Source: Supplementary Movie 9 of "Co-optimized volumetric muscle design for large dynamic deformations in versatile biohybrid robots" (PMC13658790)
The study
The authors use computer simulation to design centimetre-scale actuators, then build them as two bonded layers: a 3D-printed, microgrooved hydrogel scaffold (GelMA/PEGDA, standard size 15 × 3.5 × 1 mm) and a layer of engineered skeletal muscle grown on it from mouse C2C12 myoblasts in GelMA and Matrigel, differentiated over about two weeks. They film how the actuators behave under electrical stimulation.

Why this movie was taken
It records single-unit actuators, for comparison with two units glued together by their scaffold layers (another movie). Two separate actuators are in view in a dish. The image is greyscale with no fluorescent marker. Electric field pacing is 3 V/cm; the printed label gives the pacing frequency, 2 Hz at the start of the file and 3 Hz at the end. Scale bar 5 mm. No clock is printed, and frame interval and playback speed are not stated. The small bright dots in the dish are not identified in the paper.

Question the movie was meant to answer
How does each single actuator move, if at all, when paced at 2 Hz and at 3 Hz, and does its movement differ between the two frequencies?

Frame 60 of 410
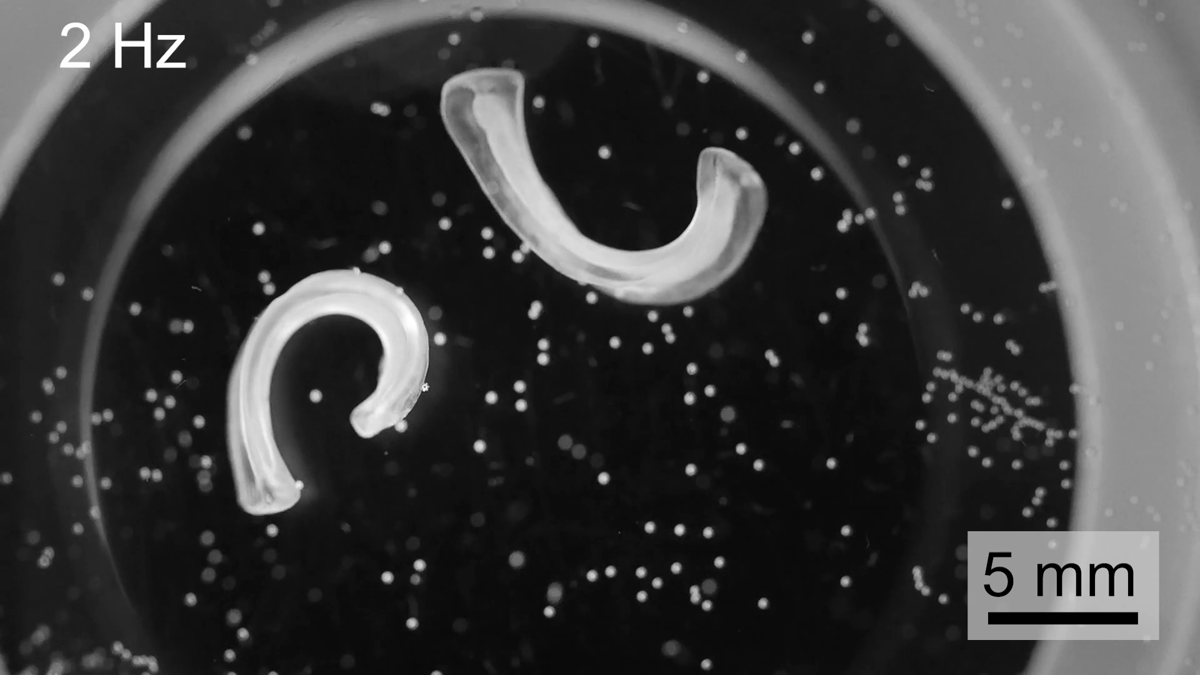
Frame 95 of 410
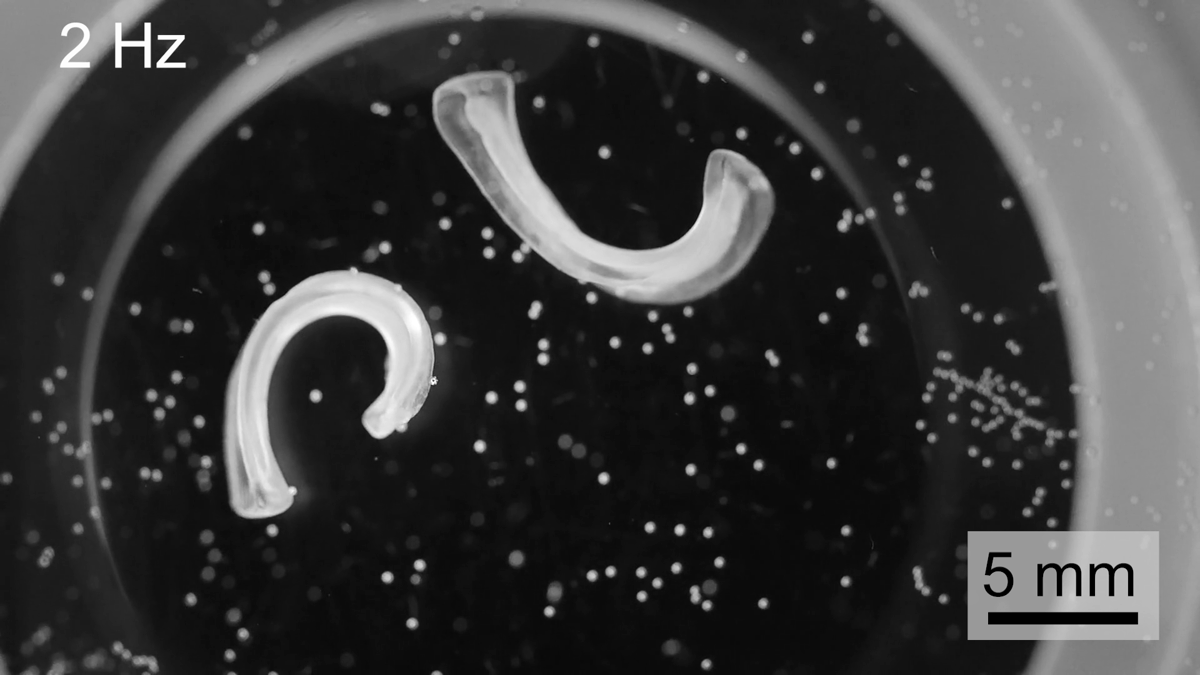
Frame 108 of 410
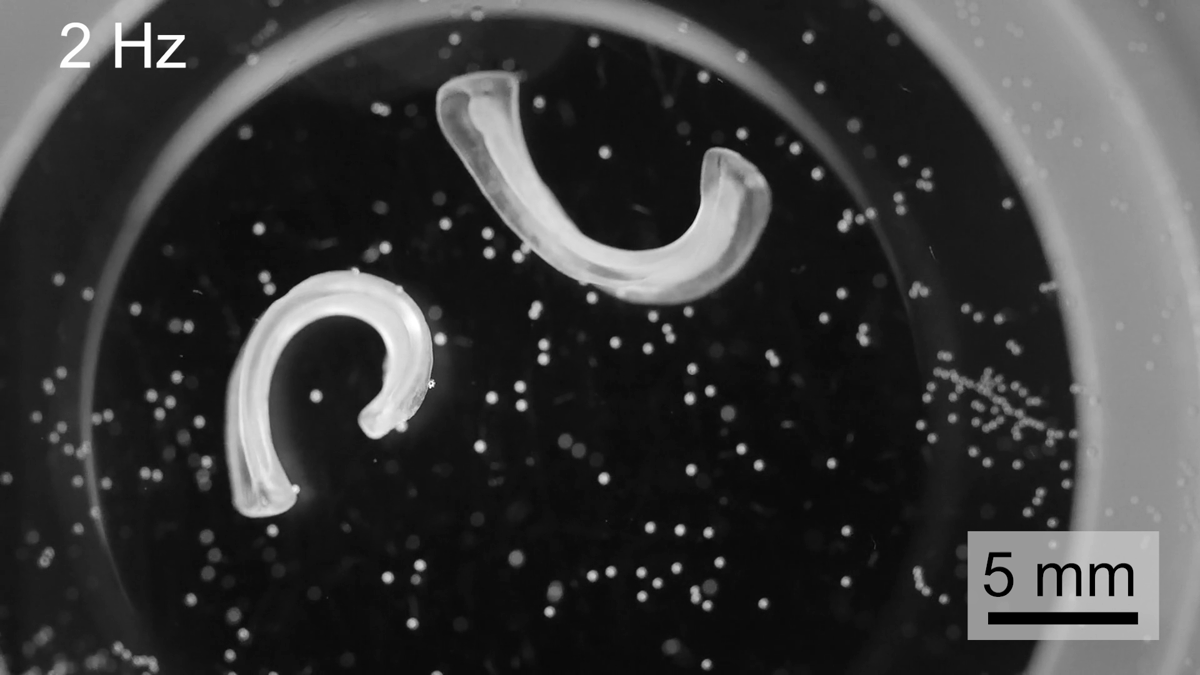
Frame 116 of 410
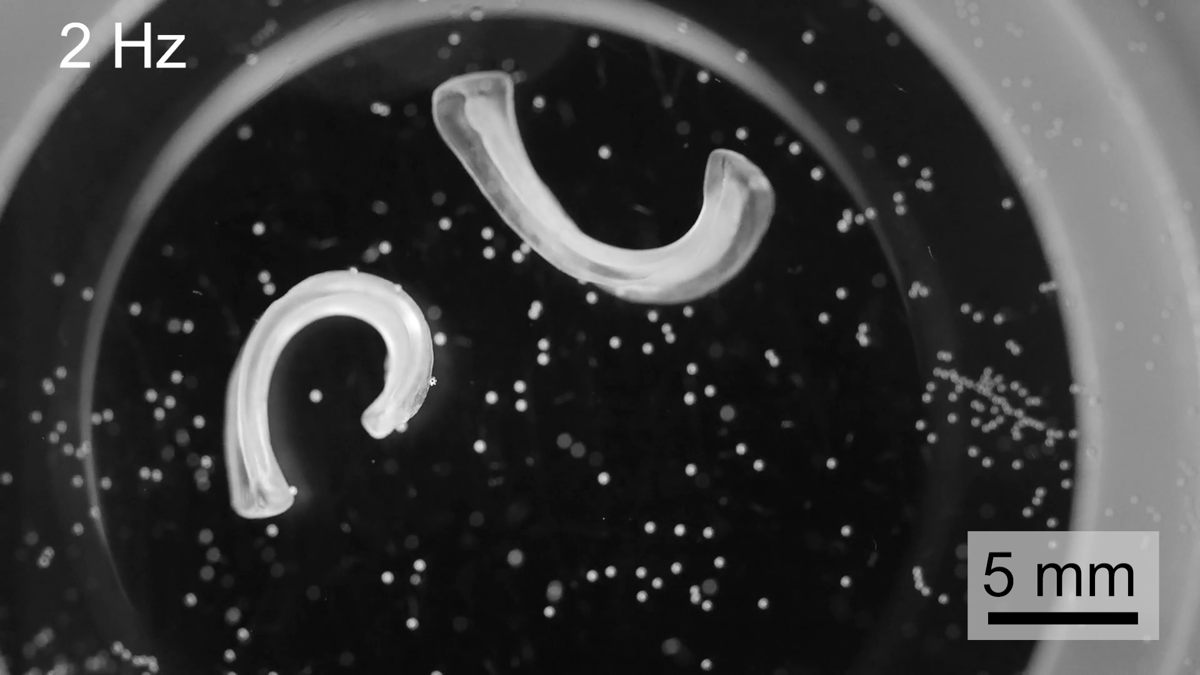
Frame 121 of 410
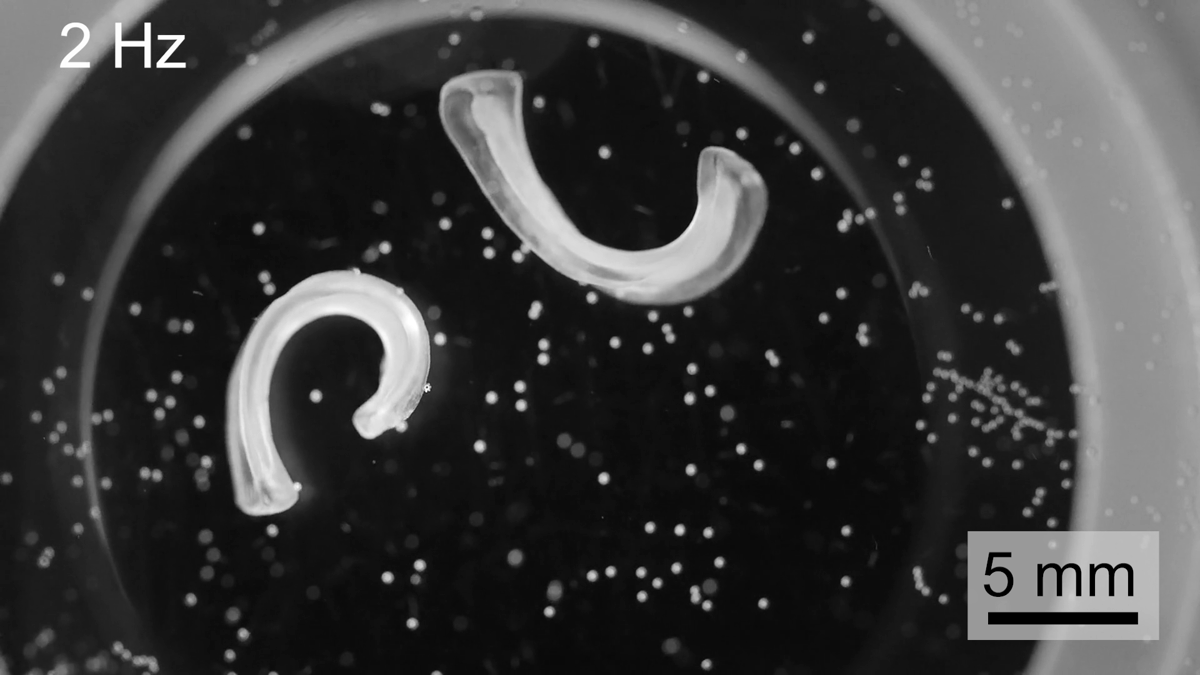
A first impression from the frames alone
Beat-to-beat alternation of long and short twitches in skeletal muscle, which fades during the recording. Seen: the hook's limb stays flexed about 6.3 frames in long twitches and 4.3 to 4.9 in short ones, in strict alternation. The kymograph strokes alternate wide and narrow until about frame 198, then become alike. The U does not alternate under the same pulses and frame sampling, so half-frame sampling is not the cause. Known: alternans is well described in heart muscle. Inference: the hook may sit near a period-doubling threshold at 2 Hz, with the 2:1 response at 3 Hz as the severe form of the same state. The fading suggests a drifting tissue state and argues against a fixed alternating stimulus, but does not exclude one.

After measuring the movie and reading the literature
Lab-grown muscle alternates long and short twitches
One of two lab-grown muscle strips shocked twice a second gave short and long twitches in turn for twelve twitches, then two alike, while its neighbour in the same dish stayed regular; the cause is untested.

Two strips of engineered mouse muscle lie in one dish and receive the same pulses. The cause of what follows is untested: no calcium, voltage or polarity record exists here.

At 2 Hz, one of the two strips, the hook, answers every pulse but gives short and long twitches in strict turn for 12 twitches; the next 2 are alike and short. At its base, short twitches last 4.4-5.1 frames at half height and long ones 5.2-6.3, and long ones reach further. The other strip, the U, is regular.

The obvious artefact is sampling, because a pulse falls every 12.5 frames. Folded on a clock taken from the U, odd and even U twitches overlap, while hook twitches share their first rise and then part. The U has small odd-even differences, up to 0.46 frame, that change sign between ends and over time; the hook's base differs by 1.1-1.5 frames until beat 10. The paper's own length trace of this construct agrees: beats 2, 4, 6, 8, 10 and 12 are deeper than their neighbours, by small margins in the first pairs, and alternation then stops except for one isolated deep beat. The panel titles and caption of that figure disagree on frequency; the movie supports the titles. The passages I read do not comment on the pattern.

At 3 Hz the hook gives 11 twitches for the U's 21 (Fig. S16A). Alternation at 2 Hz and a 2:1 response at 3 Hz suggest incomplete recovery between pulses. Heart cells pass through these states, including alternation that resolves at a constant rate. But one measurement speaks against the simple version: at 3 Hz the hook rests longer between twitches than at 2 Hz, yet its twitches are shorter. The clips are separate, so a change of tissue state between them could explain this, but the link between the two states is weak.

The main rival is local: the extra contraction is late and mostly at one end, so a patch there may fire on every second pulse, or twice. Movement alone cannot decide. An alternating stimulus is unlikely but not excluded.

The double unit shows no alternation over 15 twitches at 2 Hz; at 3 Hz one end seems to skip one pulse. Fig. S16F shows 7-8 alternating twitches that stop, which I could not match to the movie. Four other movies were screened only coarsely. 

So the pattern is real in one strip, already plotted but unremarked. What may be new is one case in engineered skeletal muscle; searches of titles and abstracts found alternans only in heart.

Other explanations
1. Local 2:1 recruitment: a patch near the base fires only on alternate pulses, or fires twice, on top of a regular twitch. For: late, mostly at the base, tip amplitude constant. Against: the tip is also prolonged, though the base could pull it mechanically. About 33%. Needs imaging along the strip to separate.
2. Spontaneous activity entrained by pacing: another actuator beats spontaneously at about 3.5 Hz (Fig. S15). Against: strict locking to pacing for 12 beats and no separate unpaced twitch in the hook. About 10%.
3. Alternating or uneven stimulus: polarity is not stated (function generator, 1% duty cycle). Against: U waveform the same on odd and even pulses; alternation stops in mid-pacing. A near-threshold or differently oriented hook could sense what the U does not. About 7%.
4. Half-frame sampling: against, folded waveforms separate for the hook and overlap for the U; sampling unchanged when alternation stops; the paper's trace also shows it. Under 2%.
5. Friction or contact at the base: could shape the base's movement; not excluded, would not alone produce strict alternation. About 3%.

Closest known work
Nearest opened: PMC11466891 (passages). Rabbit ventricular myocytes: action potential alternans that resolves, persists, or grows to a 2:1 response under constant pacing. Same: alternation that ends at constant rate, with 2:1 as a neighbouring response. Differs: single heart cells with voltage measured; here skeletal tissue, movement only. Left as new: one case of the movement pattern in engineered skeletal muscle, not its mechanism.
PMC8539281 (not opened, abstract start): cardiac long/short potentials with large/small calcium transients.
PMC3534077 (not opened, abstract start): C2C12 myotubes paced at 1 Hz; no alternation mentioned there.
PMC13658790, the source (passages read): plots the signal without comment.
Six searches found no mechanical alternans in engineered skeletal muscle; they match titles and abstracts only, so absence is weak.

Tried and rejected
Phase-correlation tracking failed on a library option and was replaced. The first hook-base patch missed the hook and was redone. Double-unit tracking ran off the image and was redone; tip A has large fit error at 3 Hz, so the skipped pulse was checked by region signal and by eye. Half-frame sampling tested by folding and rejected. Matching S16F to the movie 10 clip failed. At 3 Hz the hook rises about 0.5 frame before the U but lags it by about 0.2 at 2 Hz: unexplained. In my first draft I did not weigh the shorter twitches at 3 Hz against the recovery model; probability lowered for that.

